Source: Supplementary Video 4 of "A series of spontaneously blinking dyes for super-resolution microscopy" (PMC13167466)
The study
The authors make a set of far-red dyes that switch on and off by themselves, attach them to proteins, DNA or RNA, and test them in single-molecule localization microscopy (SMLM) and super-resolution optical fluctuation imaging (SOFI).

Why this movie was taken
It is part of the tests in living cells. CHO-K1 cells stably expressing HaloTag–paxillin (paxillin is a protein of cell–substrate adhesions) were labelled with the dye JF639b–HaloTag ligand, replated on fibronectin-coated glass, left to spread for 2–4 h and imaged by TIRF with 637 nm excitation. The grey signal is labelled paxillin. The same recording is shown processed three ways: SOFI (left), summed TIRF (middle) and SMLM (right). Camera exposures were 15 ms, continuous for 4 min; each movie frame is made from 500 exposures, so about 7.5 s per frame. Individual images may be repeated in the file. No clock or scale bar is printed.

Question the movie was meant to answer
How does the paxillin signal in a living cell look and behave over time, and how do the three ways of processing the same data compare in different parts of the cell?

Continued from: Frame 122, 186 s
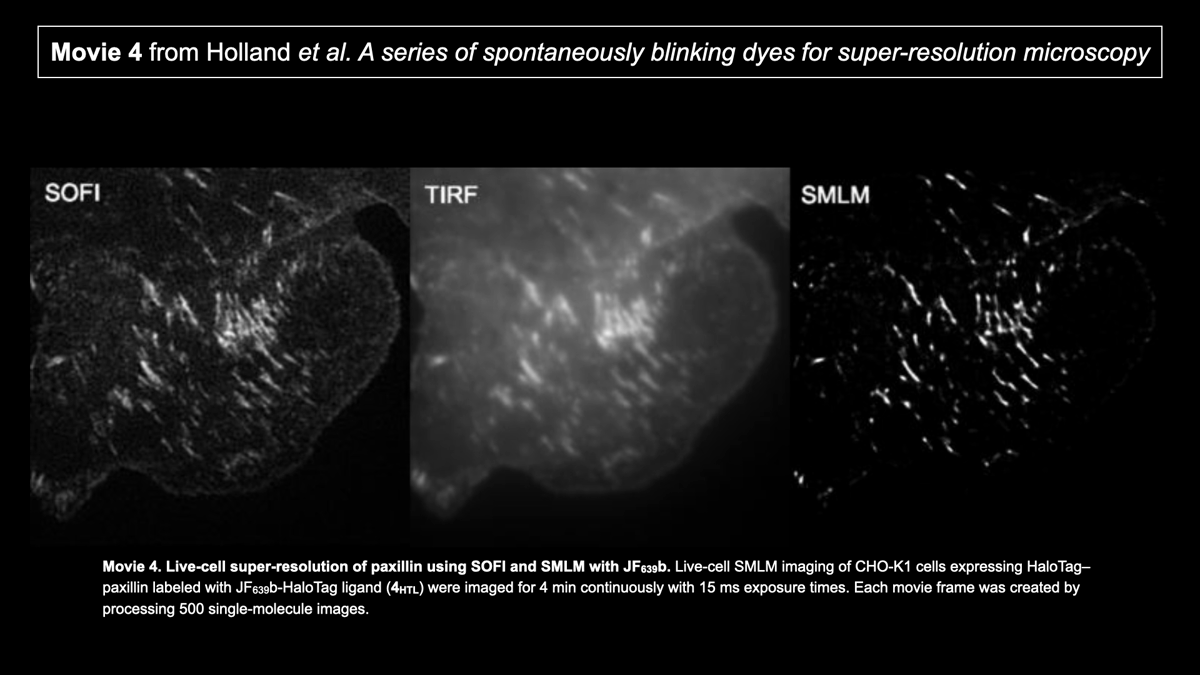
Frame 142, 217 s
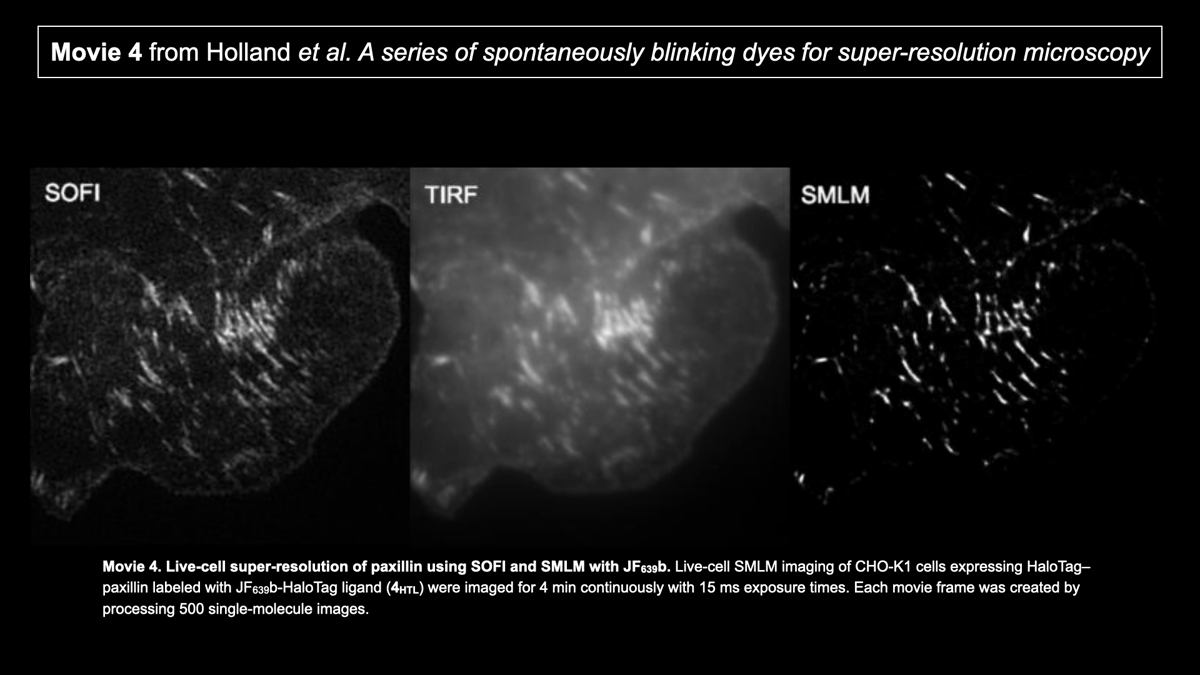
The cell's edge stays stalled and most of its adhesions hold. In SOFI and TIRF, the free flank, lower bulge and notch gain no ground beyond flicker. The dense cluster stays at its site for more than three and a half minutes, as expected if its links to fibronectin and actin outlast paxillin exchange; its streaks remain joined near their lower ends.

The oblique adhesions between the cluster and the free flank remain distinct in all three reconstructions but now hold a plateau, so their paxillin gain has probably ended or become too slow to resolve. The row of small adhesions between the cluster and the upper flank also persists. The thin line pointing from the adjoining area toward the cluster recurs, which supports a persistent structure.

The clearest movement is near the opposite side of the cell, where the isolated adhesion continues to slide inward, by about a quarter of its length, while the cluster does not follow. A local inward pull is therefore likelier than drift of the whole cell. Focal adhesions also slide slowly in spreading REF-52 cells (PMC2535565).

Behind the lower margin, the paxillin arc persists without moving inward or lengthening into mature adhesions. If these are small contacts, they have probably not engaged enough actin tension to elongate; a membrane fold remains possible.

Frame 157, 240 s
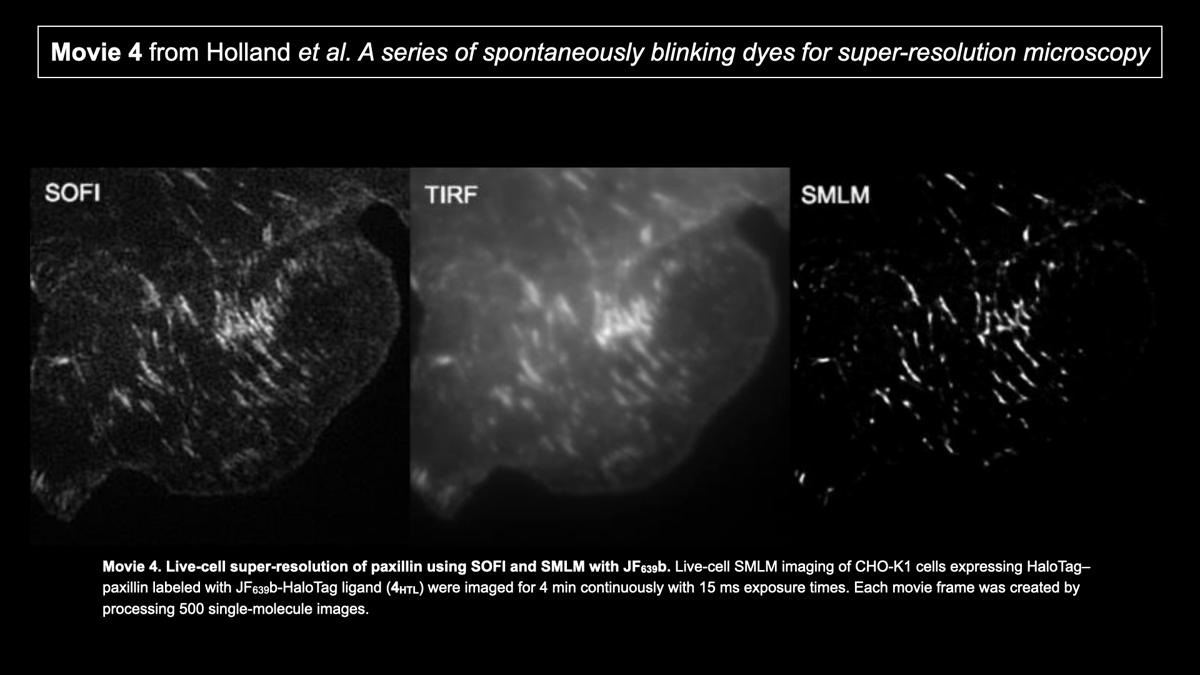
The cell ends the recording with its free edge stalled and most of its anchors in place, but one adhesion still moving. The dense cluster stays at its site to four minutes, with streaks joined by the bar across their lower ends, so its links to fibronectin and actin probably outlast repeated paxillin exchange, though exchange itself was never measured. The free flank and lower bulge gain nothing resolvable, consistent with actin assembly still being offset by retrograde flow or membrane tension.

Near the opposite side of the cell, the isolated adhesion slides farther inward. It has now travelled about its own length since it began to slide and has turned by roughly 75 degrees since the start, so inward tension there probably exceeds its hold on fibronectin.

Behind the lower margin, the paxillin arc keeps its hooked outline in SOFI and TIRF, and SMLM still finds compact foci at the same fixed sites. This favours a row of small contacts; a membrane fold carrying mobile paxillin would be less likely to return to the same spots, though it is not excluded.

SMLM resolves the stable adhesions most sharply, whereas SOFI better preserves the faint edge and the continuous outline of the arc, where paxillin may be sparse or mobile.

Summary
Paxillin sits inside integrin adhesions that connect fibronectin, through talin and vinculin, to actin. In other cells, small contacts form under a protruding edge, and tension matures some of them while paxillin keeps exchanging.

In this already spread cell, the free flank advanced until about 75 s and then stalled. The lower margin stopped unevenly, its end nearest the flank last, at about 135 s; a second protrusion beyond the notch gained most of its ground by about 150 s. Actin assembly was probably then offset by retrograde flow or membrane tension. The dense cluster kept its site for four minutes, but its lower part brightened by about a quarter in TIRF and its streaks became joined by a bar (148 s onward).

Oblique adhesions between the cluster and the free flank strengthened steadily from about 35 s, nearly doubling their TIRF contrast by 180 s, then held. A paxillin arc emerged behind the lower margin at about 90–117 s. Near the opposite side of the cell, one adhesion turned by roughly 75 degrees and, from about 120 s, slid inward by its own length.

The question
The movie answers this partly. Paxillin appears as long-lived elongated adhesions, weaker puncta, a thin marginal band and diffuse signal. SMLM separates the cluster's streaks best and resolves the arc into foci, but leaves the margin dotted and nearly absent by 240 s; its total signal also falls about 15% after 160 s. SOFI removes much of the haze and keeps the margin and arc readable, but its overall brightness fluctuates between frames. Summed TIRF shows the whole footprint and the steadiest slow trends but blurs neighbouring adhesions. Edge movement (0 versus 75 s) is clearest in SOFI and TIRF. The lobe's dim interior beside the cluster does not darken in TIRF; adhesions around it brighten. Paxillin exchange, true resolution and the cause of SMLM's edge loss (mobility, crowding, sparse sampling or bleaching) cannot be judged here.

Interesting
First, the oblique adhesions began strengthening while the flank still advanced and continued after it stopped (35–180 s), so pausing alone cannot explain it. In spreading rat fibroblasts, filopodial adhesions elongated as the lamellipodium overran them and widened when it paused (PMC4167701). I am confident of the gain, less of the cause. Image actin and vinculin alongside paxillin, and add a myosin or ROCK inhibitor.

Second, one adhesion turned and slid inward (120–240 s) while the cluster stayed. Confidence is high for the movement; slipping and treadmilling cannot be told apart. Bleach a stripe across it, or track single paxillin molecules, and measure traction.

Third, the arc returns to the same three SMLM foci (117–240 s). Small contacts are likelier than a membrane fold, and adhesive actin waves, which in U2OS cells always travel (PMC3206032), fit less well. Co-image membrane, actin and talin.

